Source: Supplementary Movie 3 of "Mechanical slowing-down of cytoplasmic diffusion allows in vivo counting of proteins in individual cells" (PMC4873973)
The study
The authors build a microfluidic chip in which a pressurised, flexible PDMS membrane presses live Escherichia coli against a glass coverslip for imaging, and test whether it can be used to study proteins present in very few copies per cell.

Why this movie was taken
It is part of the basic characterisation of the chip, and is paired with a movie of unpressed cells on an agar pad. The E. coli constitutively express the fluorescent protein mEos2 from a plasmid; it is not described as fused to another protein. Only the small fraction of mEos2 spontaneously in its red state is used; bright signal is mEos2 fluorescence. Valve pressure is 20 psi. HILO (inclined laser sheet) imaging, 30-ms exposure, single grey-scale panel. The movie is described as real time; the exact frame interval is not stated. No clock or scale bar; effective magnification 250× (about 64 nm per camera pixel, if the file was not resized).

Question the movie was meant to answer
What does the mEos2 signal look like inside a pressed cell at this exposure time, and how does it behave from frame to frame?

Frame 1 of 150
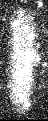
A single live *E. coli* lies squeezed between a flexible PDMS membrane and the glass, and its cytoplasm is filled with mEos2. The cell makes this protein continuously from a plasmid, and because it is not described as fused to anything, it should have no particular anchor. mEos2 matures in a green state and normally needs violet light to turn red; here only the few molecules already red report.

In unpressed *E. coli*, a free protein this size typically diffuses at several µm²/s despite the crowding by ribosomes, nucleoid and other proteins. In 30 ms it would cross much of the cell's width, spreading its light into a haze. The experiment asks whether a molecule in a compressed cytoplasm still blurs this way or stays put long enough to form a spot.

At the start, the red mEos2 pool is probably close to its fullest, before laser exposure bleaches it. Signal occupies nearly the whole rod, fading at its margins and poles, as expected for a cytoplasmic protein, with no obvious exclusion from the nucleoid. Overlapping molecules, perhaps with some autofluorescence, saturate the display, so uniform brightness here cannot distinguish fast diffusion from many slow molecules. Fewer emitters would be needed to tell.

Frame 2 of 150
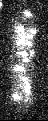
Much of the cell's red mEos2 has probably gone dark within one frame, because the laser bleached it or drove it into a dark state. The glow outside the cell also falls by almost half, so part of the drop is background shared by the field, perhaps fast-bleaching autofluorescence, rather than mEos2 in this cell. New synthesis could not refill the pool so fast, since fresh mEos2 matures green over minutes or longer.

The remaining emitters now separate into patches, including a compact spot isolated near one pole and others toward midcell and the opposite end. The smallest are about a quarter to a third of the cell's width, close to the optical limit, so some molecules probably moved little during the 30-ms exposure. Freely diffusing mEos2 should have smeared much farther. Compression may slow it by tightening cytoplasmic crowding, though mEos2 clustering is an alternative. Larger patches probably contain several overlapping molecules, and the faint haze between them could hide faster ones.

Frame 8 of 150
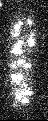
The red mEos2 molecules are mobile, but apparently too slow to blur away within one exposure. The patches keep rearranging: the large mass in the half nearer the once-isolated polar spot breaks into separate foci, and midcell thins out and then lights up again. Because a bright object just outside the cell stays put, drift is an unlikely cause. Such reshuffling weakens the idea of fixed mEos2 clusters, though small mobile oligomers remain possible.

The polar spot is the clearest single track. It stays compact, shifting by only about a tenth of the cell width between most frames, and then vanishes from its place. Bleaching, blinking or a larger jump to a nearby focus would all fit. If exposures follow closely, such steps are far shorter than those of free mEos2 in an unpressed cell, consistent with compression slowing diffusion. The pole itself could also be confining this molecule.

Elsewhere, crowding makes identities ambiguous, so blinking may mimic movement. Overall signal falls only modestly, so the steep early loss has slowed.

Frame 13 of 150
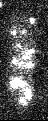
The mEos2 molecules keep redistributing through the pressed cytoplasm, while many still form compact spots during a single exposure. Near the sparser pole a spot disappears, another appears closer to the tip in the next frame, and then two neighbouring foci give way to one elongated patch and finally one round spot about a fifth of the cell width across. A bleached molecule cannot return, so either one blinked back on or another diffused in. The elongated patch could be two overlapping molecules or one moving mid-exposure.

Plausible steps here reach roughly a fifth of the cell width. At the stated magnification the flattened cell is about 1.5 µm wide, so if exposures are back to back this suggests somewhat under 1 µm²/s. In unpressed *E. coli* the closely related mEos3.2 diffuses at about 11 µm²/s (PMC9374337), so the slowing would be more than tenfold, though linking is uncertain.

Two bright patches toward this pole fade abruptly in one frame, whereas the opposite half stays bright. Local bleaching or blinking, plus chance diffusion, could explain this imbalance without directed transport.

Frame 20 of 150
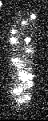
The pressed cell's mEos2 is still mixing, and as molecules bleach and spread apart, more of them resolve as separate spots. The crowded mass at midcell breaks up, and the sparser half now carries about six foci, each about a quarter of the cell width across. Net movement out of the fuller region could explain this, and so could blinking, but it fits the earlier idea that the imbalance arose by chance.

The spot nearest the sparser pole gives the best track, if it is one molecule. Over four successive frames it moves by under a tenth, then over a quarter, then about a tenth of the cell width, and looks slightly stretched after the longest step. Such uneven steps suit a random walk with some motion during exposure, and argue against anchoring at the pole. The opposite half still merges into broad patches, probably because too many emitters overlap there, so its mobility cannot be compared.

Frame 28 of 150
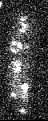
The fuller half has lost enough red mEos2 emitters to resolve into individual foci, supporting the view that its broad patches were overlapping molecules. Its bright mass narrows to a band across the cell, then fades over a few frames to small spots amid faint haze. Bleaching or dark states probably dominate here, because the sparser half gains no matching brightness. Signal is now spread more evenly along the rod.

Near the sparser pole, two foci converge into a touching pair, stay almost still for one step, and then separate into distinct spots. If these are the same molecules, they met by chance rather than forming a stable complex, further weakening the clustering explanation.

At the opposite pole, a focus alternates between compact and diffuse. A molecule moving different distances during successive exposures would do this, as would blinking or molecular exchange. The haze suggests some mEos2 still blurs within 30 ms, so slowing may be incomplete.

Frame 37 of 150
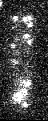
The red mEos2 pool mainly reshuffles over these frames. Midcell foci merge into a broad mass one frame after the last note, form an oblique chain, then separate and leave midcell nearly dark, while a large patch builds toward the pole farther from the stationary outside object. Total signal stays close to its frame-28 level, so chance regrouping explains most of this, with some returning dark-state or newly red molecules possible. The fuller half nevertheless remains about a fifth dimmer than at frame 20, so the emitter loss there was lasting even though patches can re-form.

Near the other pole, a compact focus shifts by about a quarter of the cell width, then barely moves over the next frame. If it is one molecule, this again suits a slowed random walk. Two frames later, several foci occupy this end, so molecules diffused in or switched on.

Foci appear along both sides and near both poles, arguing against one fixed attachment site, while persistent haze leaves room for faster molecules.

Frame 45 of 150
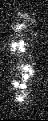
The mEos2 molecules keep wandering through the pressed cytoplasm, and the large patch at the fuller pole proves temporary. It breaks into separate foci within a few frames, briefly gathers into a round mass over half the cell width across, then resolves into foci again. That reversibility fits chance overlap of mobile molecules and argues against a stable polar aggregate.

Sharpness changes too. In the other half, compact foci form a loose chain, but one frame later those nearest that pole give way to haze while a pair nearer midcell stays bright. If that pair came from the two foci there just before, each moved about a quarter of the cell width. The haze may be molecules moving farther during the exposure, or emitters going dark partway through, so mobility is probably slowed but uneven.

The stationary outside object also goes dark in one frame, as a fixed emitter could by bleaching or blinking; it no longer serves as a drift reference.

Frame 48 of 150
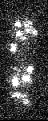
Red mEos2 is exchanging between haze and resolved spots at both poles. The pole that had become hazy at the last note gains a streak, then four foci, then a crowded group. The opposite pole fades to haze for two frames before patches return. The haze was therefore not lasting: molecules may have moved less during the later exposures, diffused in, or left dark states. Permanent bleaching alone cannot explain recovery.

Other mEos2 molecules remain compact throughout. In the half whose pole dimmed, a side focus shifts by roughly a tenth of the cell width per frame over two steps, while a neighbouring mass resolves into two spots. If the focus is one molecule, its short steps again support slowed diffusion, with mobility differing between molecules or moments.

Midcell stays sparse for these four frames, but its earlier bright masses argue against a completed septum; chance emptiness is more likely.

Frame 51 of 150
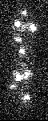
The red mEos2 molecules now show clearly uneven mobility within one cell. Beside the pole that was crowded at the last note, a compact focus barely moves across four frames, while a focus nearer midcell takes two steps of about a quarter of the cell width, then almost stops. If each is one molecule, whole-cell drift cannot explain the difference. Brief binding or caging in the squeezed cytoplasm could; the still focus could also be a small oligomer or a misfolded copy. My earlier case against anchoring therefore holds for most molecules, not necessarily all.

In the other half, bright foci merge into a band across the cell, separate, and regroup, as chance overlap would allow. One focus moves toward midcell in two steps, then disappears by bleaching, blinking or moving. The crowded polar group thins abruptly to two bright foci amid haze as a new focus appears at the tip; a long jump or recovery from a dark state would fit.

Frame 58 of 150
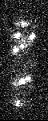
Individual mEos2 molecules in the pressed cell probably alternate between near-standstill and movement. In the half farther from the tip focus, one compact focus off midcell barely shifts through four of the frames up to frame 55, then moves by about a tenth of the cell width per frame and finally joins an oblique band. If this is one molecule, temporary caging or weak binding fits better than a permanent anchor.

Beside the opposite pole, another focus stays put for three frames, fades to haze, and then reappears at almost the same position for two more. A bound molecule blinking there would do this, but so would a second molecule arriving, so the site is only a candidate trap.

Midcell gains two foci and empties again within about three frames, further supporting chance emptiness over a septum, although no crossing is proven. Resolved foci remain about as numerous as before, so net emitter loss is small; blinking or newly red molecules may offset bleaching.

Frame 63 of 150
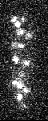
The mEos2 molecules spread out again, and the fuller half shows that crowding there is temporary. Its separate foci draw into one dense mass, stay gathered for about three frames, then break within one frame into at least four foci reaching toward the pole. Lasting slightly longer than earlier gatherings, this still looks like chance overlap of mobile molecules rather than a stable cluster, though a few emitters switching off could help the split. The candidate trap beside that pole is occupied again in four of the five frames, which strengthens it a little.

In the opposite half the oblique band fades in one frame, while a focus nearer that pole stays within about a tenth of the cell width over the last three frames. If it is one molecule, it is probably caged or weakly bound.

Midcell stays dark through frame 61, gains a hazy patch, then carries two compact foci, so it is accessible or holds molecules that were dark. About a dozen foci now resolve, more than at frame 58, but this reflects declumping: the cell's total signal is only a little over half its frame-2 level, so bleaching and dark states have already depleted the pool.

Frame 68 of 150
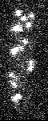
The mEos2 molecules at midcell give the clearest side-by-side evidence yet that mobility differs between molecules or sites. Of the two midcell foci in the last note, one stays within about a sixth of the cell width for five frames, then disappears or joins the nearest oblique patch. The other steps away from midcell by up to a quarter of the cell width per frame, then turns back and meets a second focus, forming an elongated patch. If each is one molecule, the reversal fits a slowed random walk, while the steadier one may be caged or weakly bound. Continuous occupancy of midcell further weakens the septum idea.

At one pole, foci gather into a compact mass, brighten abruptly, then disperse into five foci closer to the tip. The brightening needs more than regrouping: emitters probably returned from dark states or diffused in. The opposite half thins and its tip goes dark, but the two changes need not be linked, since bleaching, blinking or inward movement would all empty it.

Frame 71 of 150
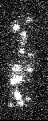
The balance of red mEos2 signal tips back toward the pole whose tip had gone dark. Small foci reappear at that tip over two frames, so bleaching alone cannot explain its earlier darkness; molecules diffused in or left dark states. Beside it, a bright compact focus shifts by only about a tenth of the cell width over the interval and stretches along the cell's long axis. Caging, weak binding or a small oligomer would fit, as would successive molecules overlapping there.

At the other pole, five foci become a row of three; two of these probably merge into one bright round spot, which falls to faint haze in one frame. Molecules leaving or switching off would explain this; a lasting cluster would not.

The elongated patch from the last note splits into two foci, supporting a chance meeting of two molecules rather than one smeared by motion. One focus then probably crosses toward the opposite side by about a quarter of the cell width, again indicating uneven mobility.

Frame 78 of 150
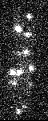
Several mEos2 molecules in the pressed cell probably stay within small regions for many exposures while others travel. The bright focus beside the fuller pole stays within about a fifth of the cell width, stretching obliquely at frames 72 and 73 and rounding up again, until it dims in place at frame 77 and is gone at 78. Bleaching or a dark state explains this better than escape. A focus has sat near this place in almost every frame since 59. Loose caging, weak binding or a small oligomer would fit; the stretching means that a second molecule overlapping there is also possible.

In the opposite half, an inner focus moves by about a tenth of the cell width or less per frame from 72 to 78. A neighbour approaches it by about a fifth of the cell width, nearly touches, then retreats, as in a slowed random walk. A new focus at that pole's tip arrived by diffusion or switched on.

Near midcell, two foci merge and re-emerge side by side across the cell, again fitting chance overlap. The stretch toward the formerly fuller pole is now largely dark, with only small foci at its tip, so the balance between the halves has reversed.

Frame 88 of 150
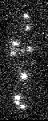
The mEos2 molecules nearest the tip focus stop looking still, so any caging there was temporary. Their bright spot becomes two by frame 80, the surrounding foci spread apart, and by frame 86 several merge into one dense, bright mass. By frame 88 only two small foci remain, so this was chance overlap, not a lasting cluster; bleaching, dark states or diffusion toward midcell could have emptied it.

At midcell, three foci at frame 83 give way to haze at 85, then one compact patch at 86. A recovery this quick suggests some molecules moved too far during one exposure to form a spot, although blinking is possible.

The opposite pole falls to faint haze at frame 86, yet carries three foci by 88. Only one nearby focus could have been lost from the pair toward midcell, so migration from that pair alone is unlikely; returning dark-state molecules or slowed hazy ones probably contributed. About nine foci remain overall, but the cell's total signal has fallen to roughly a third of its frame-2 level. Bleaching and dark states are therefore steadily draining the pool, and the local recoveries only offset part of it.

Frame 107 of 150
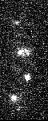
The visible mEos2 pool keeps thinning, because bleaching and dark states outpace recovery, while one molecule appears held beyond midcell. About ten foci or patches are present at frame 94, but only about six at 107, two of them faint, and total signal drops by about a third between these frames.

In the half that held the tip focus, molecules form separate foci at 94, two broad patches at 97, an oblique chain at 101, and only a touching pair by 107. Such rearrangement again fits chance crowding of mobile mEos2. With little gain elsewhere, lost emitters explain the shrinkage better than migration.

Just beyond midcell, a compact spot stays within about a tenth of the cell width of one place in every frame from 90 to 107, and is steadier still after 98, although a neighbour briefly joins it. An unbroken run like this makes replacement unlikely. Tight caging or binding would fit, as would an emitter stuck to the glass beneath the cell, like the stationary object outside it. It is about as bright as other isolated foci, so a large oligomer is less likely. Nearer that pole, foci merge, separate and change places over the same period, so mobility differs within this half rather than falling throughout it.

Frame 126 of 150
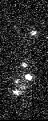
The mEos2 molecule just beyond midcell now looks held and blinking. Its spot weakens at frame 112, is dark at 113, returns at 114 and 115, is dark again at 116 and 117, and from 118 sits within about a tenth of the cell width of the same place, dimming only briefly at 123. It drops to background within a frame or two and returns at similar brightness, as one emitter cycling through a dark state would; an oligomer should dim in steps. Repeated arrival at one trap would also fit.

The touching pair separates, and foci in that half then appear progressively nearer its pole, with one left by 126. If these are the same molecules, they covered most of a cell width, over 1 µm, by frame 120. That is long but possible for slowed diffusion, and exchange or newly lit molecules could shorten it; directed transport is not needed.

In the other half, about five foci persist in some form until 116, including a bright pair near the pole. At 117 that entire half is almost dark, and foci are back at 118 and 119, the held one included. The opposite half does not dim, so the lamp did not fail; coincident dark states and fast motion could explain it.

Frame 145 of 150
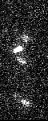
The mEos2 molecule just beyond midcell again behaves as if held and blinking. Its spot persists through frame 133, is dark for four frames, returns to the same place at 138, dims at 139, is bright from 140 to 142, fades at 143 and is then gone. Each return has much the same brightness, as expected of one emitter. A short excursion is an alternative, because a focus about a third of a cell width away occupies frame 135.

The half that had kept one focus refills as the other empties. Two or three foci join it by 135, blur into a streaky mass at 139, tighten into one bright patch at 142, and by 145 leave an elongated bright patch flanked by dimmer ones. Mobile molecules meeting by chance fit this, with dark-state recovery adding signal; directed migration is not needed.

At the emptier pole, one focus wanders within about a quarter of the cell width from 132 to 142, less steadily than the held spot, then a broader one appears roughly a third of a cell width away, consistent with confinement by the pole followed by escape, or with replacement. Only about four patches remain, but total signal is little changed since 126, at about a quarter of its early level, so recovery now nearly matches loss.

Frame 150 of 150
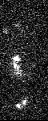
The last visible mEos2 molecules remain mobile and mostly compact, so motion in the pressed cell is still slowed, not stopped. In the fuller half, the elongated patch softens at 146, tightens, and steps toward midcell by about a seventh to a quarter of the cell width per frame through 149. If it is one group or molecule, a short one-way run fits a random walk. The neighbouring patch splits in two at 148, one part probably meets the moving focus at 149, and a chain follows at 150, again without a lasting cluster.

Toward that half's pole, two foci sharpen at 149 and almost vanish at 150, so switching or faster motion is likely. At the opposite pole, one focus dims at 148, recovers, and becomes a pair. Total signal nevertheless stays near a fifth to a quarter of its early level, so these returns show recovery offsetting loss rather than refilling the pool. The held spot beyond midcell does not return, leaving bleaching, a longer dark state or escape unresolved.

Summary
A pressed *E. coli* cell carries mEos2 made from a plasmid, and only the few molecules already red are seen. At frame 1 their overlapping light fills the cytoplasm. By frame 2 much has gone dark, inside the cell and in the background around it, and compact patches emerge. From then on, mEos2 foci shift, meet, merge and separate without forming a lasting cluster, as expected for slowed random motion. By frame 28 both halves contain resolved foci; at frames 58 and 78 the foci are redistributed along the rod. Total signal falls throughout, halving about every 65 to 70 frames and levelling near a quarter of its early value by about frame 120; clipping of bright areas means the real loss is larger. Local recovery at emptied sites shows that molecules arrive or switch back on, but only slows this decline. By frame 150 a midcell chain, a pair near one pole and faint signal elsewhere remain. If exposures ran back to back, the movie lasts about 4.5 s. The bright object beside the cell kept its place from frame 2 to 44, and the cell outline does not visibly move, so whole-cell drift is not the cause of the motion. The object seen outside at frame 1 is a different one.

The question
In 30 ms, mEos2 in the pressed cell appears mostly as compact, roughly round spots about a fifth to a quarter of the cell width across, with some haze or elongated patches. Frame 1 is too crowded to tell. Between frames, probable single foci move from under a tenth to about a quarter of the cell width, or fade and reappear. The pattern keeps about half its frame-to-frame correlation after one frame and loses nearly all of it within ten. Its spreading suggests roughly 0.3 to 0.9 µm²/s, if frames are 30 ms apart, against about 11 µm²/s for the related mEos3.2 in unpressed cells (PMC9374337). The paired movie of cells on agar shows the contrast: mEos2 there is a smear or broad blob that changes place almost completely each frame, with a correlation near 0.1. A pressed cell with SprE-mNeonGreen shows the opposite limit, spots that stay put. Compression therefore slows mEos2 without immobilising it. Another valve-based study also found cytoplasmic particles slowed, by nearly an order of magnitude (PMC6200837). That each spot is one molecule is unproven, and overlap and blinking make tracks uncertain.

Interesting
First, a focus just beyond midcell holds one place in every frame from 90 to 112, and again in most frames to 143, while neighbours move. It goes dark for one to four frames and returns at similar brightness, close to that of other isolated foci. One bound or tightly caged emitter that blinks fits best; a molecule stuck to the glass beneath the cell, or a trap visited repeatedly, remains possible, and an oligomer is less likely. mEos2 is known to switch reversibly in its red state (PMC6260607). I am fairly confident it is held, but not of what holds it. Imaging the same cell after releasing the pressure would separate caging from sticking.

Second, two looser sites were occupied in most frames of shorter runs, one beside each pole (about frames 48–65 and 59–77), and foci elsewhere alternate with haze. Compressed cytoplasm may be uneven, with dense regions that cage protein briefly. In unpressed cells, protein diffusion is already slower near the poles (PMC9374337). Chance overlap could also explain these sites. Strobed, faster tracking with a nucleoid marker, across several pressures, would test whether caging follows density.

Third, signal falls steeply between frames 1 and 2, and one half of the cell goes almost dark at frame 117 and recovers at 118. The first drop includes background, so autofluorescence probably contributes; the second fits coincident dark states or fast motion. Pressed cells lacking mEos2 and fixed mEos2 cells under identical light would separate these.

